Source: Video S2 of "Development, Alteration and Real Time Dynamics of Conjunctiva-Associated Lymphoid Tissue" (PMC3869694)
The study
The authors use a BALB/c mouse model to study conjunctiva-associated lymphoid tissue (CALT), organized lymphoid follicles under a specialised lymphoepithelium in the nictitating membrane of the eye. They examine its development, its response to topical antigen, particle uptake and cell behaviour.

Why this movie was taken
It is part of the live imaging of CALT compartments, here the lymphoepithelium. CALT was induced by repeated topical antigen (keyhole limpet hemocyanin with cholera toxin B for particle experiments), and the anaesthetised, ventilated mouse was imaged by two-photon microscopy (710–730 nm excitation). Single greyscale panel, 2D time series: grey signal is intrinsic tissue autofluorescence, not a cell-type-specific marker; bright white dots are fluorescent microspheres applied to the eye surface. A label with arrows, seen in the last frame, marks an "Intraepithelial pocket"; the paper calls it a basolateral pocket, a feature associated with M-cells. The printed clock runs from 0 to about 4 min; the colour bar is labelled Time. No scale bar is visible.

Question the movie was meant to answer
What do cells in and around the epithelial pocket do over time, and where are the microspheres?

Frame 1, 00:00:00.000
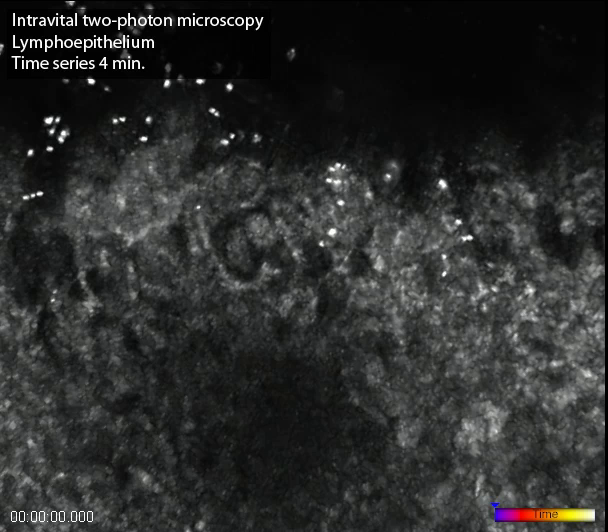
The lymphoepithelium is the antigen gateway of the conjunctiva, a thin epithelial cover over a lymphoid follicle in the nictitating membrane, here induced by repeated topical antigen. In gut and other mucosal lymphoid tissue, M-cells carry particles and microbes from the surface into a basolateral pocket where lymphocytes and antigen-presenting cells wait, so sampled antigen travels only a short way to immune cells. The experiment asks whether CALT has such a pocket, whether its cells move, and where microspheres placed on the eye end up.

At the start, the epithelium borders the dark space at the eye surface, and its cells are visible through their own autofluorescence, at this excitation probably mostly NAD(P)H, so cell types cannot be told apart. Just beneath the surface, a rounded compartment with a brighter rim and a dark gap encloses a few roundish cell bodies. This arrangement fits cells lodged in an intraepithelial pocket, presumably leukocytes. Many microspheres lie outside the tissue, singly or in clusters, while others sit at its edge or overlap the epithelium, and none is clearly inside the pocket. A single plane cannot separate internalised beads from those in surface folds, and motility cannot yet be judged.

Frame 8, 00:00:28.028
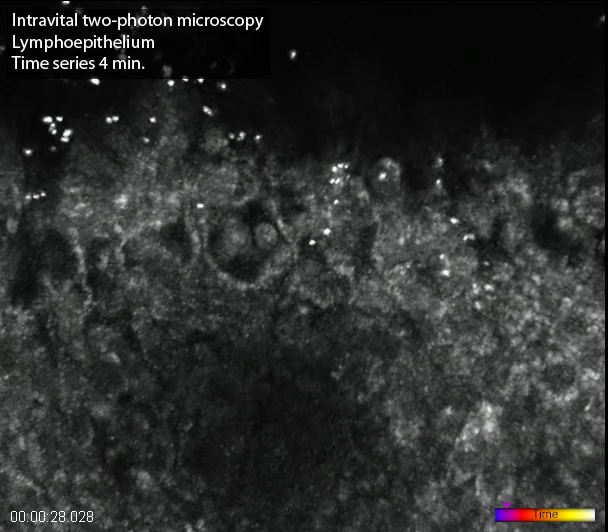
The pocket's two cells are changing their arrangement, and the tissue just beside the pocket is changing too, as if a cell were moving in. Both bodies could be told apart within the first seconds. The smaller, round one has since slipped about a quarter of its width deeper along the larger, dimmer one, and a dark cleft now parts them. The enclosing wall and a bead-like spot at its surface-facing end stay in place, so the compartment as a whole is not leaving the plane. T cells in lymph nodes average over 10 µm per minute (PMC4865483), ample for so small a shift, though a slight depth change could still mimic it. Deep to a few beads lodged beside the pocket, a dark space that was open at first is filled by a broad cell body by 00:00:28.

The tissue also moves through focus, probably with ventilation or heartbeat: a bead cluster deeper in the neighbouring epithelium appears, fades and returns within seconds, which is neither uptake nor transport. No bead is clearly inside the pocket. At the surface, a rounded cell profile encircles a bead, which could mean a cell holding it or simple overlap; it was already there at the start.

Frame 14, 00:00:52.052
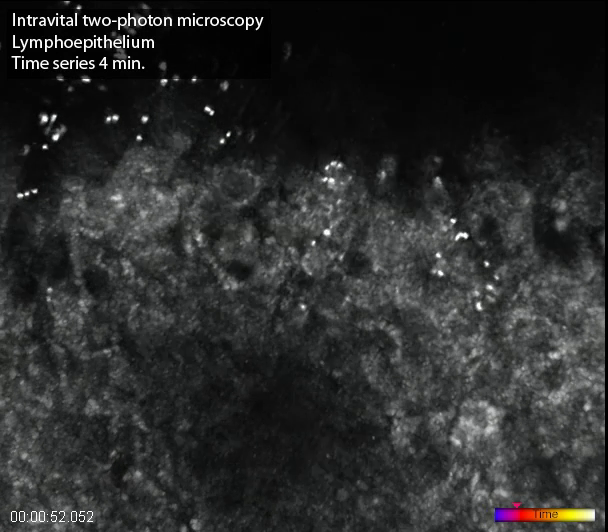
The pocket's cells spread into its dark gap while the wall stays sharp, so much of this closing is probably cell movement. Between 00:00:28 and 00:00:48 the gap on the deeper side shrinks by about 60%, the larger body broadens into it, and the smaller one slides nearly half its width deeper. The curved wall and its bead-like spot hold their positions, as expected if leukocytes are crawling and changing shape inside a fixed chamber. Only in the last view does the spot dim, part of the wall disappear and a round cell profile appear nearer the surface, so a change of depth adds to the final closing.

Beside the pocket, a cell body moves in beneath the lodged beads. The dark space there fills progressively over about 24 seconds, after the space deeper down had filled, while the beads above stay put; this suggests a cell advancing toward the surface. Deeper still, a small rounded cell has a bright spot at its edge, dimmer than most beads, so a granule or a defocused bead.

The deep bead cluster vanishes and returns at nearly the same place, now sharper, so its beads are held stably and no inward transport is visible.

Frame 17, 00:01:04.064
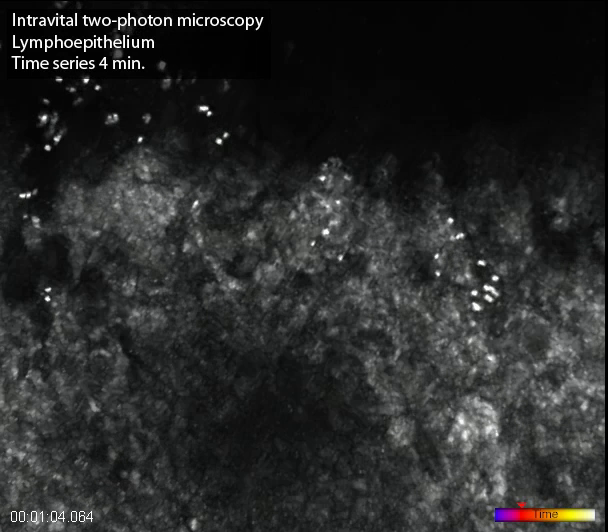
The pocket is a lasting compartment rather than one that filled: its dark gap and enclosed cell bodies reappear within about four seconds, remain visible in the next view, then blur again as the tissue shifts in depth. Pocket and surrounding epithelium change to a similar degree over these 12 seconds, so this stretch adds little about crawling. The curved epithelial rim on one side persists, and the spot at its surface-facing end is bright again where it has been since the start. It is about as small and bright as a microsphere, and it lies on the wall, not among the enclosed cells. Inside one enclosed body a bright granule appears, broader and dimmer than a bead; lysosomes of macrophages and dendritic cells are autofluorescent at similar excitation (PMC3197633), so it may be such a granule. The cell body beneath the lodged beads beside the pocket is still there.

The deep microspheres in the neighbouring epithelium keep nearly the same arrangement while more become sharp, so they are lodged together rather than being carried inward. Dark space beside them intermittently extends toward the surface, making a narrow fold or cleft somewhat more likely than uptake into cells, although one plane cannot settle this.

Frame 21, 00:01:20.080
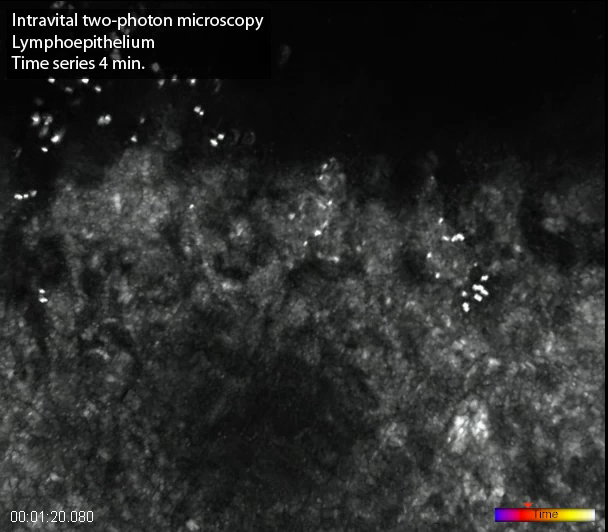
A cell leaves the space beside the pocket: the dark gap beneath the lodged beads reopens step by step over these 16 seconds, while the beads above it stay in place and epithelium further away keeps its pattern. That favours cells moving through this space over a simple change of depth. The pocket itself is quiet. After blurring it returns with a rounded, granule-bearing cell body inside the curved wall and a dark gap on its deeper side, and its bead-like spot is still on the wall, outside the cells. Surface beads, deep beads and tissue shift sideways together, which is tissue motion.

The neighbouring microspheres border a rounded lobe of epithelium, with dark space next to the deep cluster, which favours a cleft or intercellular gap over beads scattered within cells. Two further beads appear briefly on the cluster's deeper side, then vanish within about four seconds while the cluster stays in place. They probably lie just out of plane, so beads reach further into the tissue than a single view suggests, but nothing here shows transport. A bright granular body deeper still, perhaps one large cell or several together, changes outline as the plane shifts; its identity is unknown.

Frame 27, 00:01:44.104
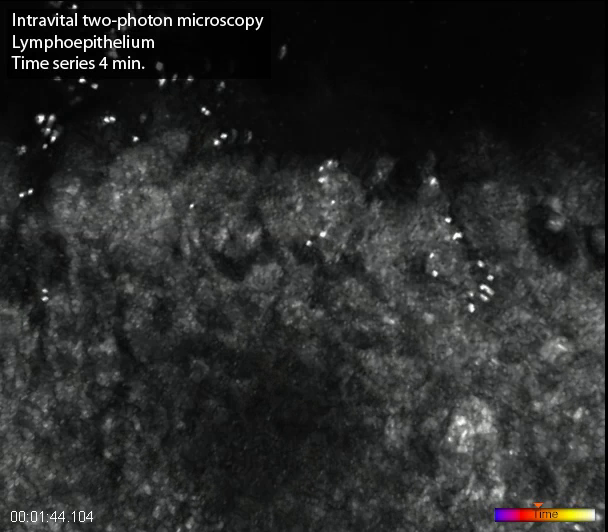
Two rounded cells now lie side by side in the pocket above a crescent-shaped gap that roughly doubles in area over these 24 seconds, so the pair is being repositioned within a chamber whose marked wall stays still. Each holds a bright granule, broader and dimmer than a microsphere, which would suit a phagocyte's lysosomes but does not identify the cells. Beside the pocket, the space beneath the lodged beads stays open until about 00:01:40 and then starts to fill again.

The microspheres look increasingly like particles lodged along tissue boundaries. Beads in the neighbouring epithelium form a broken file from the surface down to the deep cluster, with others on the opposite side of the same rounded lobe. A second file runs inward further along the surface toward the pocket. This strengthens the case for clefts or intercellular gaps, though beads inside thin cell processes remain possible. The deep cluster dims and recovers without advancing, and a spot beyond it appears only briefly, so neither shows transport.

Near the bead-lined lobe, another dark space encloses a bright rounded body that alternates between looking single and double as focus shifts. It could be a second pocket, or a surface fold holding loose cells.

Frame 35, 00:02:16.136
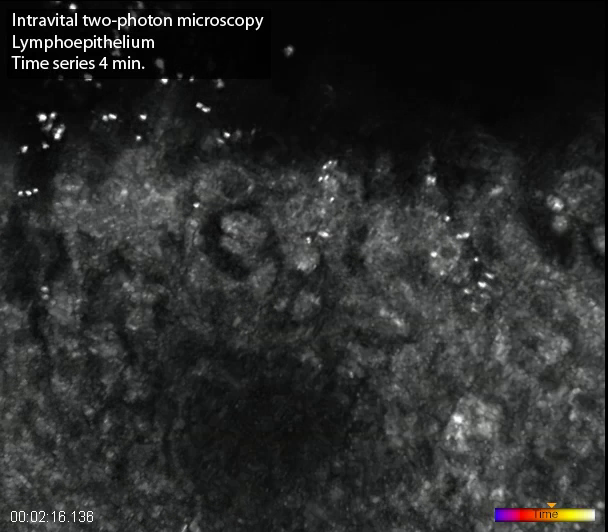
The pocket's two cells shift together across the chamber, the clearest sign so far that they are motile. Over about half a minute both move away from the wall that carries the bead-like spot, the nearer one by about half a cell width, so that the dark gap comes to run up that flank. The spot, the neighbouring beads and the bead-lined lobe hold their positions, so tissue drift does not explain the shift, although one plane cannot separate crawling sideways from cells moving in depth. By the end the pair overlaps into what looks like one large rounded mass. No bead is clearly inside.

Beside the pocket, a bright rounded lobe gradually fills the space beneath the second bead file, the second time this space has been filled; this looks like cells passing through it.

The bead-lined lobe now shows a dark centre inside a brighter ring, as expected of one cell with a weakly autofluorescent nucleus. Its beads lie around the periphery, against its border or in its outer cytoplasm. The deep cluster fades and returns without advancing.

The other dark space opens toward the surface and holds two separate rounded bodies, favouring a surface fold with shed or migrating cells over a second pocket.

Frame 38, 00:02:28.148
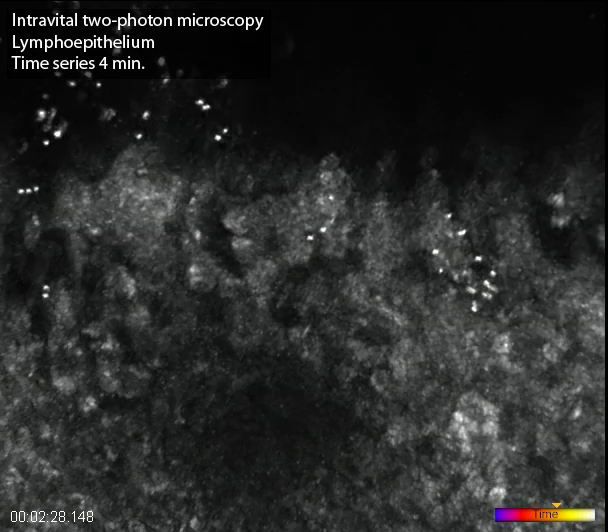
The cell body beneath the second bead file withdraws within about 12 seconds, leaving a dark space again, while the beads directly above it stay where they were. This is the second time a cell has filled and then left this space, so it looks like a route for moving cells beside the pocket. The pocket keeps its dark gap along the same flank, but its contents change from a smooth rounded mass to a notched one that merges with the epithelium on the far side. A leukocyte changing shape could look like this; the surroundings change to a similar degree and the bead-like spot on the wall dims in the last view, so a depth change could contribute.

As the bead-lined lobe's dark centre fades, more microspheres sharpen along its deeper edge, partly linking the file on one side to the deep cluster. Several of those beads now border a small dark space, which favours a cleft or intercellular gap wrapping around the cell, though peripheral vesicles remain possible. The cluster gains visible beads without advancing, so it extends in depth rather than being transported. No bead is clearly among the pocket's cells.

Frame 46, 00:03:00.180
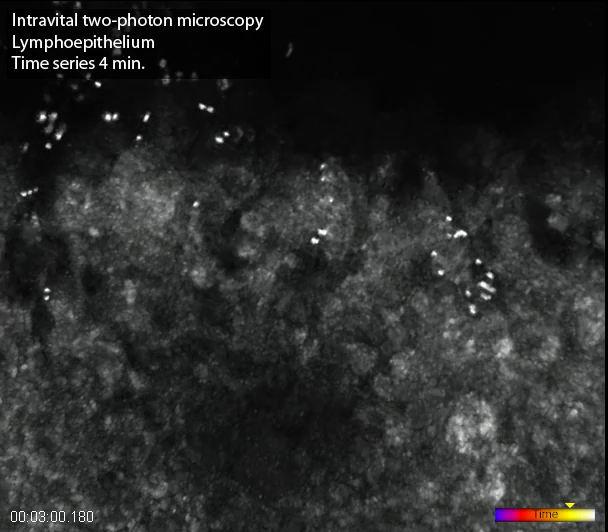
The pocket's cells hold a notched arrangement for most of this half minute, so the notch is a real division between bodies rather than a passing blur. A small rounded body stays against the flank gap on the deeper side of the notch, sliding only slightly deeper, until the notch becomes shallower near the end and the gap narrows. The slow change contrasts with the faster shift seen before, as if the cells had paused. The bead-like spot on the wall is bright again by 00:02:32 and then only flickers, as expected of small depth changes. Beside the pocket, the space beneath the second bead file stays empty.

The clearest evidence for focal movement comes from the bead-lined lobe. Isolated beads on its far side and in deeper epithelium appear at 00:02:32, fade, and several reappear at 00:02:44 in nearly the same positions before fading again, as expected if tissue motion revisits the same plane. Meanwhile the lobe's border beads and deep cluster hold their pattern without advancing, so the particles are probably lodged over a range of depths.

The second file runs from the surface to the edge of the dark space, consistent with another cleft, although intracellular beads remain possible. No bead is clearly among the pocket's cells.

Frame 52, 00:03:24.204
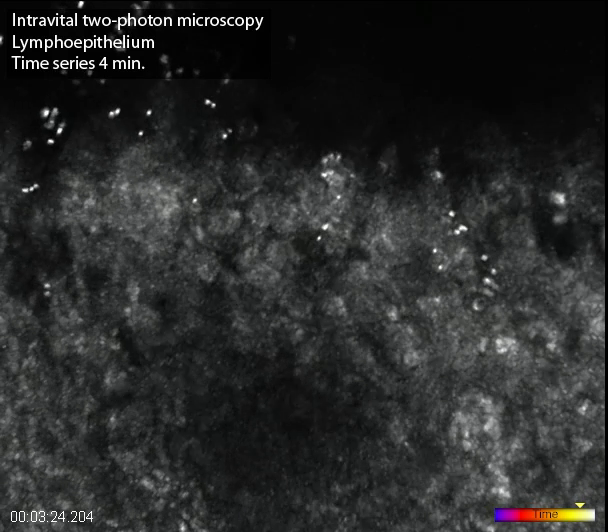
A rounded cell body comes to occupy the pocket's flank gap. Through about 00:03:12 the lobed contents lie beside this gap; it then narrows to a small deeper remnant, and by 00:03:24 a round body sits in its surface-facing part. The surrounding epithelium, the bead-lined lobe and the wall keep their pattern better than the pocket does, so a cell moving into the gap, sideways or from another depth, is more likely than the whole compartment slipping out of plane. The bead-like spot on the wall dims once and returns, and no bead is clearly among the enclosed cells. The space beneath the second bead file stays empty.

The deep microspheres stay sharp in the same pattern through most of the interval, then dim together, so the last view also includes a change of depth. One now looks like a ring, more likely a defocused bead than a bead in a vesicle. While sharp, the cluster sits in a distinct dark space, which strengthens the case for a cleft or intercellular gap, though a large vacuole remains possible.

Along the second file, more beads become visible in an arc at the epithelial surface, without any visible inward movement.

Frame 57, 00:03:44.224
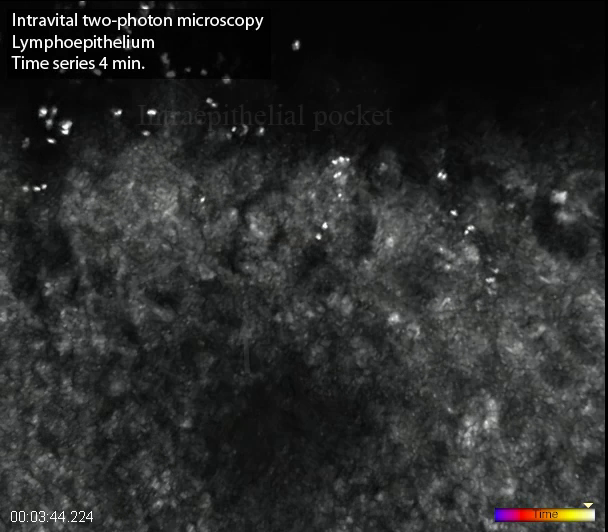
The pocket again shows two rounded cells side by side. The one that came to lie in the former flank gap stays there, and across a dark cleft from it a second body becomes distinct, brighter and granular, after views in which the contents looked lobed and merged. Both then keep their places, with a dark gap remaining on their deeper side, so the cells look settled over these 20 seconds. The bead-like spot on the wall stays in place apart from one brief dimming, and no microsphere is clearly among the enclosed cells.

The deep cluster settles one earlier question: the ring-shaped spot sharpens into compact beads at 00:03:32, confirming a defocused bead rather than a bead in a vesicle. The cluster then fades and partly returns in the same arrangement, without moving inward.

No cell body refills the dark space beneath the second file, which looks widest around 00:03:36–00:03:40, and the file's deepest beads stay at its rim. This fits beads lodged in a cleft, though one plane cannot exclude beads inside a thin cell process beside it.

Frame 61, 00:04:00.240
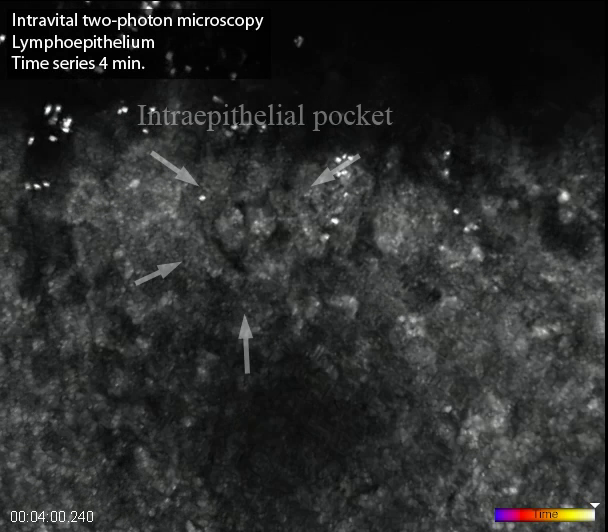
The pocket ends the movie as a chamber holding at least two separate cells, and the authors' arrows mark it as the intraepithelial pocket. The dark cleft between the two bodies sharpens from 00:03:48, and by 00:03:52 they are rounded and side by side. They resemble the pair at 00:01:44, but one now lies where the dark flank gap was for more than a minute, so it has moved back or is a different cell. The cells then look different in size and outline: one is large and round with a bright centre at 00:03:56, then smaller at 00:04:00 as its neighbour becomes broader. Leukocytes could be changing shape, but the deep bead cluster nearly drops out of view and nearby epithelium changes too, so a depth shift may explain these last differences.

The bead-like spot persists just inside the arrowed area but remains apart from both cells, so it may be in the wall or a side recess. The second bead file also holds its place beside the pocket. Thus the movie shows a lasting pocket whose cells rearrange, with microspheres nearby, but not delivery of a bead into it.

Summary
The conjunctival lymphoepithelium covers a lymphoid follicle and contains M-like cells (PMC7589149). In gut, M-cells deliver particles to a basolateral pocket holding phagocytes and lymphocytes (PMC5630697). Here a rounded pocket just below the eye surface holds roundish cells, probably leukocytes, although autofluorescence cannot identify them.

The pocket lasts the whole movie while its cells rearrange. They spread into its deeper gap by 00:00:48, lie side by side at 00:01:44, shift together away from one wall by 00:02:16, and by 00:03:24 a cell fills the gap this left. Beside the pocket, a dark space beneath a file of beads is filled by a cell body around 00:00:52 and again at 00:02:16, emptying each time. Breathing or heartbeat moves the tissue through focus, which makes beads flicker and adds depth shifts around 00:00:52 and at the end.

Microspheres remain on the surface, in files running inward and in a deeper cluster. The cluster keeps nearly the same arrangement at 00:01:04 and 00:03:00. Its beads appear lodged, probably in clefts, and none is seen travelling inward.

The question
The movie answers much of it. Cells in the pocket and in the space beside it move. Over about a minute these two places lose their pattern most: they keep roughly a third to a half of their short-term similarity, against about three quarters for a typical patch of the surrounding tissue. The pair's shift from 00:01:44 to 00:02:16, about half a cell width, happens while the wall and neighbouring beads stay still. When the same four minutes are replayed, the authors' arrows label the space beside the pocket "Cellular traffic". One plane cannot tell crawling sideways from entry in depth, nor which leukocytes these are.

Microspheres lie at the surface, around an epithelial lobe, in the deep cluster and along the file beside the pocket (00:01:04, 00:02:16, 00:03:00). One bead-like spot sits on the pocket wall, but none is clearly among the enclosed cells. Uptake and delivery are not shown.

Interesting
First, the space where cells come and go lies directly beneath lodged beads (00:00:52, 00:02:16), and the beads do not move when cells arrive or leave. It could be a route by which leukocytes reach the sampling site. I am fairly confident of the traffic, less of its purpose. Leukocyte reporter mice and fast volume imaging would show who moves, where from, and whether any takes a bead.

Second, beads surround a cell-like lobe with a dark centre (00:02:16), and the deep cluster occupies a dark space. This could be a cleft that traps particles, or peripheral vesicles in a cell. I moderately favour a cleft. A membrane label and a fluid tracer, then electron microscopy, would separate them.

Third, the bead-like spot on the pocket wall is bright from the start and keeps its place through 00:04:00 apart from brief dropouts. In size and brightness it resembles a microsphere, unlike the broader, dimmer granules inside the pocket's cells (00:01:44), which may be lysosomes. It could be a bead held before delivery, with low confidence. Spectral imaging, an M-cell marker and longer tracking would test this.

